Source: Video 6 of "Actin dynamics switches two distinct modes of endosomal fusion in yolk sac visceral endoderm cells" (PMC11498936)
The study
The authors film endocytic vesicles in visceral endoderm cells, the yolk sac cells that take up maternal proteins and have very large endosomes and lysosomes, in whole E8.5 ICR mouse embryos kept alive on a glass-bottom dish. They study how late endosomes fuse with each other and with lysosomes, and test the part played by actin using drugs.

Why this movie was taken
It is a drug-treatment movie. The embryo was pretreated for 5 min with 0.1 µM cytochalasin D, which blocks actin polymerisation, then pulse-labelled for 5 min with Alexa Fluor 488-transferrin; the drug stayed in the medium during filming. Green is endocytosed transferrin inside vesicles; actin and membranes are not labelled. One panel, confocal, observed at 15 min after labelling. The matching figure shows the layer where late endosomes lie (1–6 µm below the apical surface); lysosomes lie deeper. Methods give 40 images every 5 or 10 s, at room temperature; the interval for this file is not stated and no clock is printed. Scale bar 10 µm.

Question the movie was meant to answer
What do the transferrin-labelled vesicles do over time, in size, brightness, position and contact with neighbours, when actin polymerisation is inhibited?

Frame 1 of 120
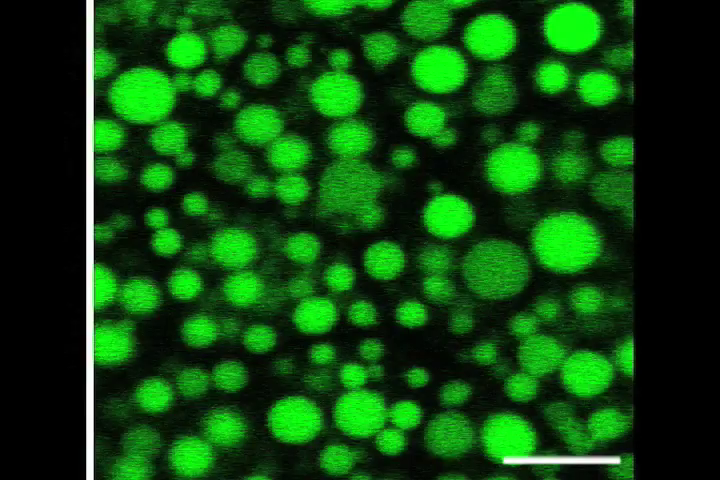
Visceral endoderm cells feed the early embryo by taking up maternal proteins across their apical surface, largely through the receptors megalin and cubilin, as known from other work. Cargo passes into endosomes that grow by fusing with one another, then reaches the deeper lysosomes for digestion. Actin could push vesicles together, hold them apart, or shape their membranes as they merge. Cytochalasin D caps the growing ends of filaments, so this movie asks which of these steps fail without new actin assembly.

The cells have already internalised transferrin despite drug pretreatment, so uptake is not abolished, though one frame cannot show whether it is slowed. Transferrin fills the lumens fairly evenly, as expected of soluble cargo, in mostly round endosomes from about 1–2 µm to 6 µm across. Some large endosomes are bright and others pale; the pale ones have probably received less cargo or diluted it, although some may lie partly out of the focal plane. Several small endosomes sit against larger ones, and one pale, lobed compartment near the centre may be a merging group or simply overlapping vesicles. These contacts are candidate fusion sites, but the frame cannot tell docking or fusion from crowding.

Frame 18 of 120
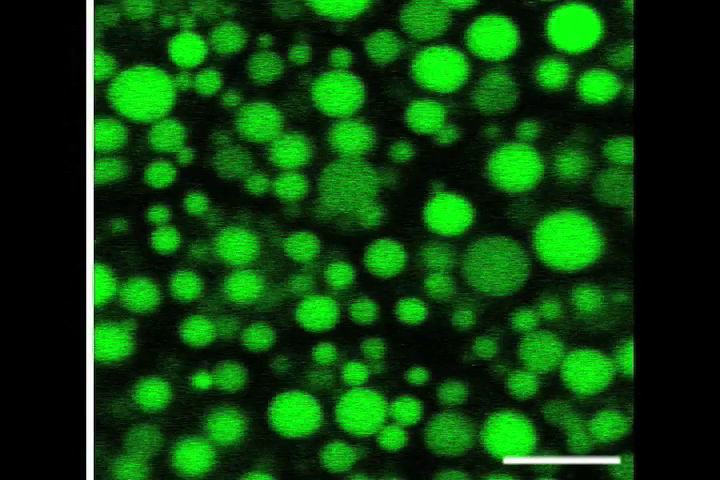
Under cytochalasin D most late endosomes stay rounded and nearly in place, but two touching pairs are remodelling. In the lower left of the imaged tissue, two pale endosomes of similar size sit side by side with little change at first. By frame 12 one has begun to shrink, at frame 15 it is flattened and drawn out toward its partner, and by frame 18 it is a small, bright bead still pressed against that partner. At the left edge, another endosome keeps its shape through frame 12, is drawn out toward its dimmer neighbour at frame 15, and is almost gone by frame 18.

Both could be fusion through a narrow neck, with the shrinking endosome emptying into its neighbour. However, the pale partner shows no clear growth, the left-edge neighbour gains little signal, and draining alone should not brighten the bead. Loss of fluid with transferrin retained would concentrate the label; discharge into something unlabelled, or a shift in depth, is also possible.

Elsewhere, small endosomes remain against larger ones, and the pale lobed compartment keeps its outline, so contact alone does not lead to rapid merging. Without an untreated comparison, this slowness cannot be credited to actin loss.

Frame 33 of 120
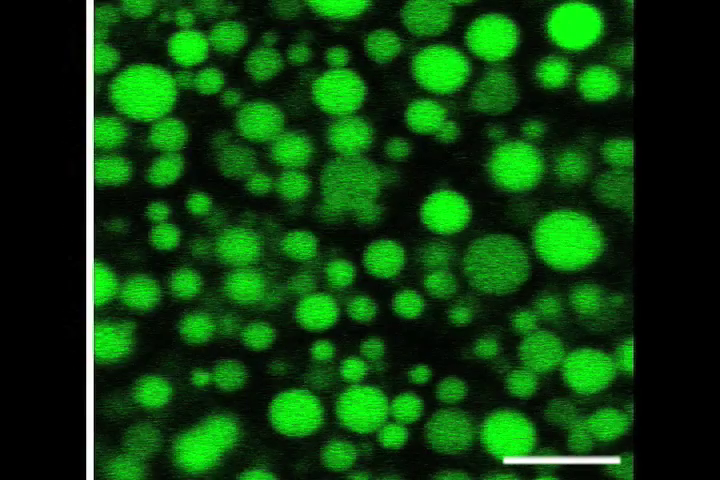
Late endosomes can still fuse under cytochalasin D, and one pair of similar size now shows it clearly. In the lower left of the tissue, two bright endosomes touch but stay distinct through frame 25. By frame 28 transferrin runs continuously between them, and by frame 33 they form one elongated body with a broad join and a slight waist. The neck has widened, but the product has not rounded up. Two joined spheres carry more membrane than one sphere of the same volume needs, so rounding probably requires membrane removal or fluid gain. Whether actin loss delays it needs an untreated comparison.

Further up on the left, a small endosome disappears as a separate body by frame 33, while the lower of its two larger neighbours stretches toward its former site, so it has probably fused too.

The pale lobed compartment also changes abruptly between frames 24 and 28: its brighter lower lobe dims to about the level of the main body while the opposite lower lobe brightens. Lumens that had only touched have probably joined and begun to mix transferrin, although a local shift in depth could look similar.

The bright bead noted earlier shrinks and dims against its pale partner, which hardly changes; this fits slow emptying, but also a move out of focus. Most other contacts persist unmerged.

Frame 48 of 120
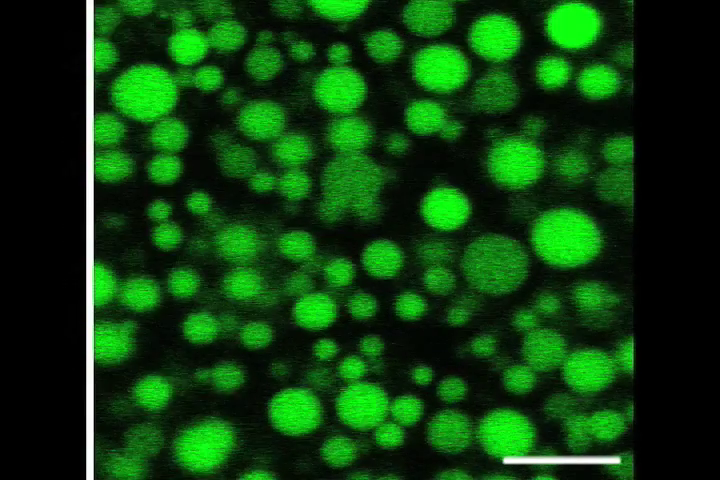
The fused late endosome rounds up gradually despite cytochalasin D. The elongated body in the lower left shortens and broadens, its waist fading by about frame 41, but at frame 48 it is still about a quarter longer than it is wide and brightly filled with transferrin. Membrane tension and fluid pressure probably pull it toward a sphere. The excess membrane may leave as thin tubules or be taken up by swelling; a transferrin-filled lumen in one plane shows neither. Full new actin assembly is therefore not strictly required for this reshaping, although this low dose may leave some filaments, and any delay needs an untreated comparison.

The stretched endosome further up on the left also becomes rounder, supporting its probable fusion with the small neighbour.

The bead beside the pale endosome fades to a faint nub without visibly enlarging its partner, so slow emptying and loss from focus remain possible. The pale lobed compartment keeps two lower lobes, now near the brightness of its body, as expected if their lumens had joined without yet rounding up. Most other contacts persist: touching is still not enough for rapid merging.

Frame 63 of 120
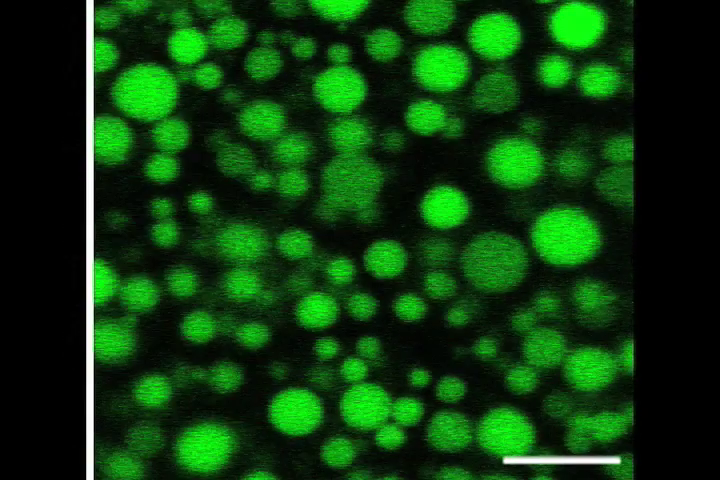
Late endosomes keep completing fusion in cytochalasin D, and a third case now supports this. At the left edge of the imaged tissue, two similar endosomes, each about 3 µm across, were touching but distinct at frame 48. By frame 51 transferrin fills one elongated body with almost no waist, so the pore opened and widened within about three frames. Rounding is slower: the body stays elongated through frame 55 and is nearly round, about 4 µm across, by frame 63. That roughly fits pooling of the two volumes and leaves surplus membrane to remove, though the image edge cuts off part of the vesicle. In both clear pairs, merging is quick and reshaping gradual, so the slow step is probably membrane handling after the pore opens.

The pale lobed compartment looks rounder above, with fainter lower lobes, suggesting slow consolidation or a shift in depth. Most other touching endosomes remain separate, so docking or pore opening probably limits how often fusion occurs.

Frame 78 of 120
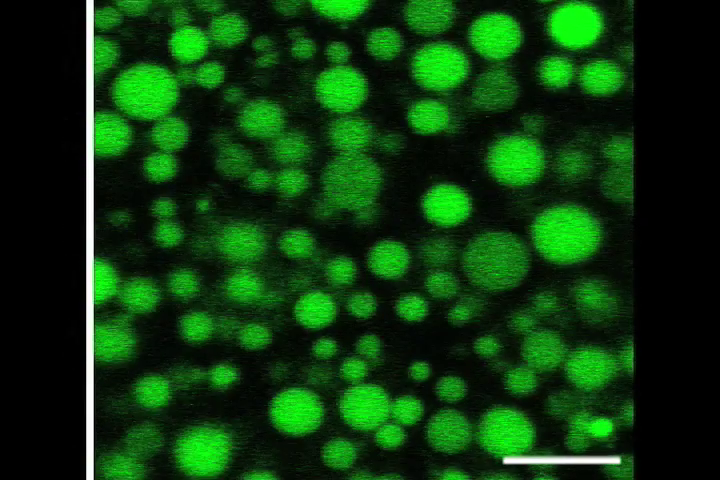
Late endosomes under cytochalasin D now show a second behaviour, collapse, in which transferrin is first concentrated and then lost from the plane. In the upper left, an endosome about 3 µm across keeps its size until about frame 65, is smaller and brighter by frame 71, and has faded to faint remnants by frame 78. A smaller, isolated endosome below it follows the same course. A third, at the lower right, condenses from about frame 70 into a bright bead that persists. In the lower left, the former partner of the first bead begins to contract and brighten from frame 75.

Shrinking with brightening suggests that water leaves faster than cargo; the later fading requires emptying or a move out of focus. In the untreated companion movie endosomes shrink, brighten and vanish in the same way, which its authors attribute to fusion with lysosomes outside the focal plane, so that is the leading explanation here, though unlabelled lysosomes cannot be seen. The first bead, at frame 18, fits this sequence, and because the isolated endosome touches no labelled neighbour, my earlier idea of emptying into a pale partner is weakened. A faint, broad patch beside the first bead's former site has slowly brightened, and could hold its cargo or be another vesicle coming into focus.

In the upper right, a dim endosome beside a brighter one keeps fading gradually, leaving a nub without enlarging its neighbour; this fits sinking better than fusion. Most contacts persist.

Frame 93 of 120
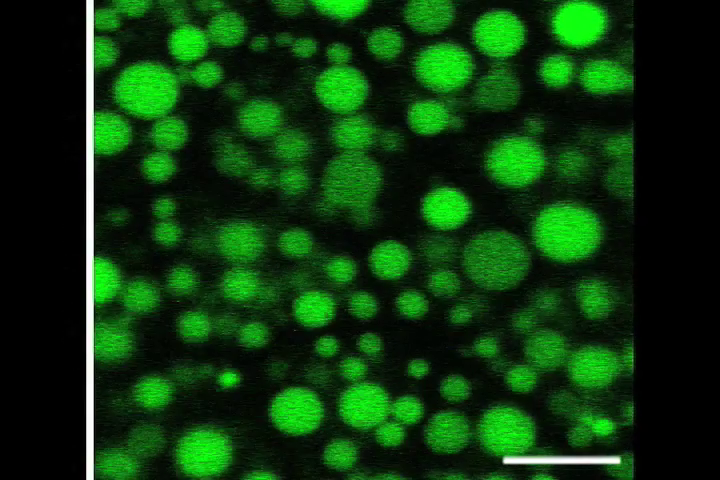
Transferrin-labelled endosomes keep collapsing under cytochalasin D, and the two phases are now easier to separate. In the lower left of the tissue, the endosome that began contracting at frame 75, then about 2.6 µm across, is already a compact, brighter bead by frame 81 and only about 1.5 µm across by frame 93. It has therefore lost volume faster than transferrin. The lower-right bead, which seemed persistent at frame 78, has moved on to the second phase, dimming and shrinking from about frame 88, while the faint remnant of the isolated endosome has gone.

The dimming bead's pale neighbour does not grow or brighten, arguing against emptying into it. Discharge into an unlabelled lysosome below remains my best guess, but sinking out of focus would also remove signal.

Fusion between labelled endosomes continues as well. On the right, below the largest bright endosome, a brighter endosome and the paler one beneath it stay distinct through frame 82; by frame 85 transferrin fills one elongated body, which shortens by frame 93. Near the right edge, another endosome abruptly stretches outward at frame 93, possibly having just joined a neighbour there. Most other contacts still hold without merging.

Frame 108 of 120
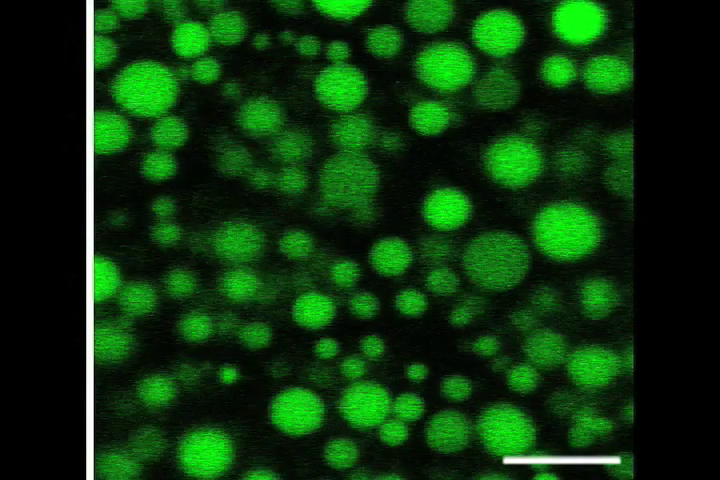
Collapsing late endosomes are now losing transferrin from the plane after having lost volume. The lower-left bead, compact and bright at frame 93, dims gradually from about frame 98 while hardly changing in size. The lower-right bead falls to about its pale neighbours' brightness over the same period and loses its sharp outline. Most intact endosomes dim far less, so bleaching alone cannot explain this; cargo release or sinking out of the plane remains possible. The pale compartments beside the lower-right bead stay at the same brightness as it empties, which again argues against transfer into them and leaves an unlabelled lysosome as the likelier recipient.

Near the right edge, the endosome that stretched at frame 93 shortens and broadens into a nearly round body, supporting recent fusion and showing again that reshaping proceeds in cytochalasin D. The elongated product of the other recent fusion, further down on the right, remains one body.

No new clear fusion appears. Two small endosomes remain pressed against a large one at the bottom centre without merging, so contact still does not ensure pore opening.

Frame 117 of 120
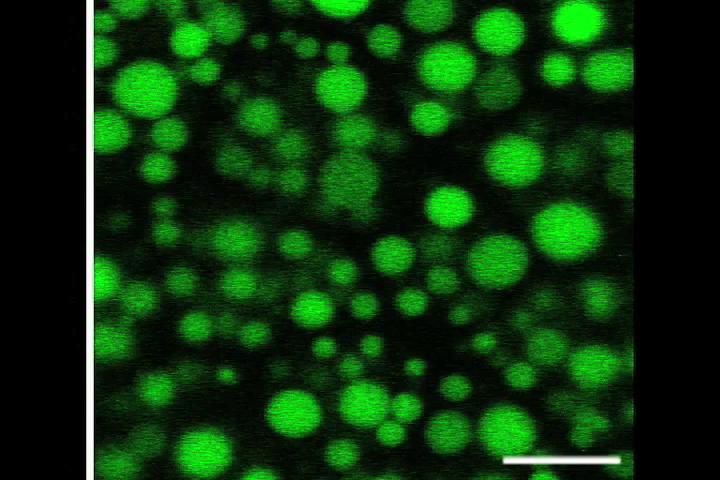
Collapse in cytochalasin D is not limited to small endosomes: the large pale endosome right of centre now appears to be entering it. After changing little through about frame 111, it contracts from about 5.4 to 4.7 µm across by frame 117 while its transferrin signal brightens by about 30%. If it is roughly spherical, it has lost about a third of its volume, so water is probably leaving faster than cargo. Sinking away from its widest plane could narrow the profile, but would not readily explain the brightening.

The lower-left bead has moved further into the second phase. It stays compact and fairly bright through about frame 115, then is clearly dimmer by frame 117, fitting cargo discharge or a move out of focus.

At the upper left, one endosome becomes elongated toward a neighbour at the tissue edge only by frame 117, suggesting recent fusion, though no rounding confirms it yet. The two small endosomes at the bottom centre still touch their large neighbour unmerged.

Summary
Visceral endoderm cells pool ingested protein in late endosomes that fuse with one another and pass cargo to lysosomes. Under cytochalasin D, transferrin-filled endosomes stayed mostly round and in place, but two processes continued.

In fusion, the lumens joined quickly and the body rounded slowly. The lower-left pair joined at frames 25–28, was still elongated at 48 and was nearly round by about 63–69. The left-edge pair joined at 48–51 and rounded by 63. A pair on the right joined at 82–85, and a right-edge endosome, stretched at 93, rounded by 108. A pale lobed compartment probably mixed contents at 24–28.

In collapse, endosomes shrank while brightening, and several then dimmed: the first by frame 18, others at 66–81 and 75–117. A large pale endosome began contracting after 111. The endosome collapsing from frame 75 is the former partner of the first bead, so it outlived that contact by many frames.

Most other touching endosomes did not merge. The file holds 40 distinct images, mostly three frames each, so it spans roughly 3–7 minutes.

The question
The movie answers this partly. With actin polymerisation inhibited, labelled endosomes change little in position, and many keep touching neighbours without merging. A few fuse into larger bodies (frames 25–69, 48–63, 82–93, 93–108). Others shrink and brighten, and some then fade (12–48, 66–81, 75–117). Complete fusion, rounding and collapse are therefore still possible at this dose. The untreated companion movie at the same time after labelling shows the same shrinking, brightening and disappearance, so collapse is not created by the drug; its authors read it as fusion with lysosomes outside the focal plane.

This movie cannot show whether actin loss slows, reduces or redirects these events, because it has no control in the same field, actin label or stated interval. Nor can one plane without a lysosome marker show where the lost transferrin goes; delivery to lysosomes is likely by analogy, but movement in depth remains possible.

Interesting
1. Collapsing endosomes concentrate cargo before losing it. This could mean water and ions leave first, perhaps through channels, as in macrophage macropinosomes (PMC9203271), with discharge into lysosomes later. I am fairly confident of the shrinkage and brightening, but not of the destination. In the untreated movie a broad, dim compartment brightens near some vanishing endosomes; here only a faint patch beside the first bead's site resembles that. Fast z-stacks with preloaded lysosomal dextran, a small fluid tracer and ion-channel inhibitors would test it.

2. Rounding may be slow. The lower-left pair, about 3.6 and 3.2 µm across, became a body of about 4.5 µm, near simple pooling, leaving roughly 10–20% surplus membrane. It took about eight images to become less than 1.2 times as long as wide; other fusions here took about four or five, against two to four in the untreated movie of early fusion. Unstated intervals and different endosome ages make this only suggestive. Matched-interval filming with a membrane dye, with and without drug, would test it.

3. Contact rarely leads to fusion; two small endosomes touched a large one at bottom centre throughout. Missing tethers, mismatched Rab identity or separation in depth could explain this. I am confident that no merging was visible, but unsure of true contact. Z-stacks with Rab5 and Rab7 reporters, with and without drug, would help.

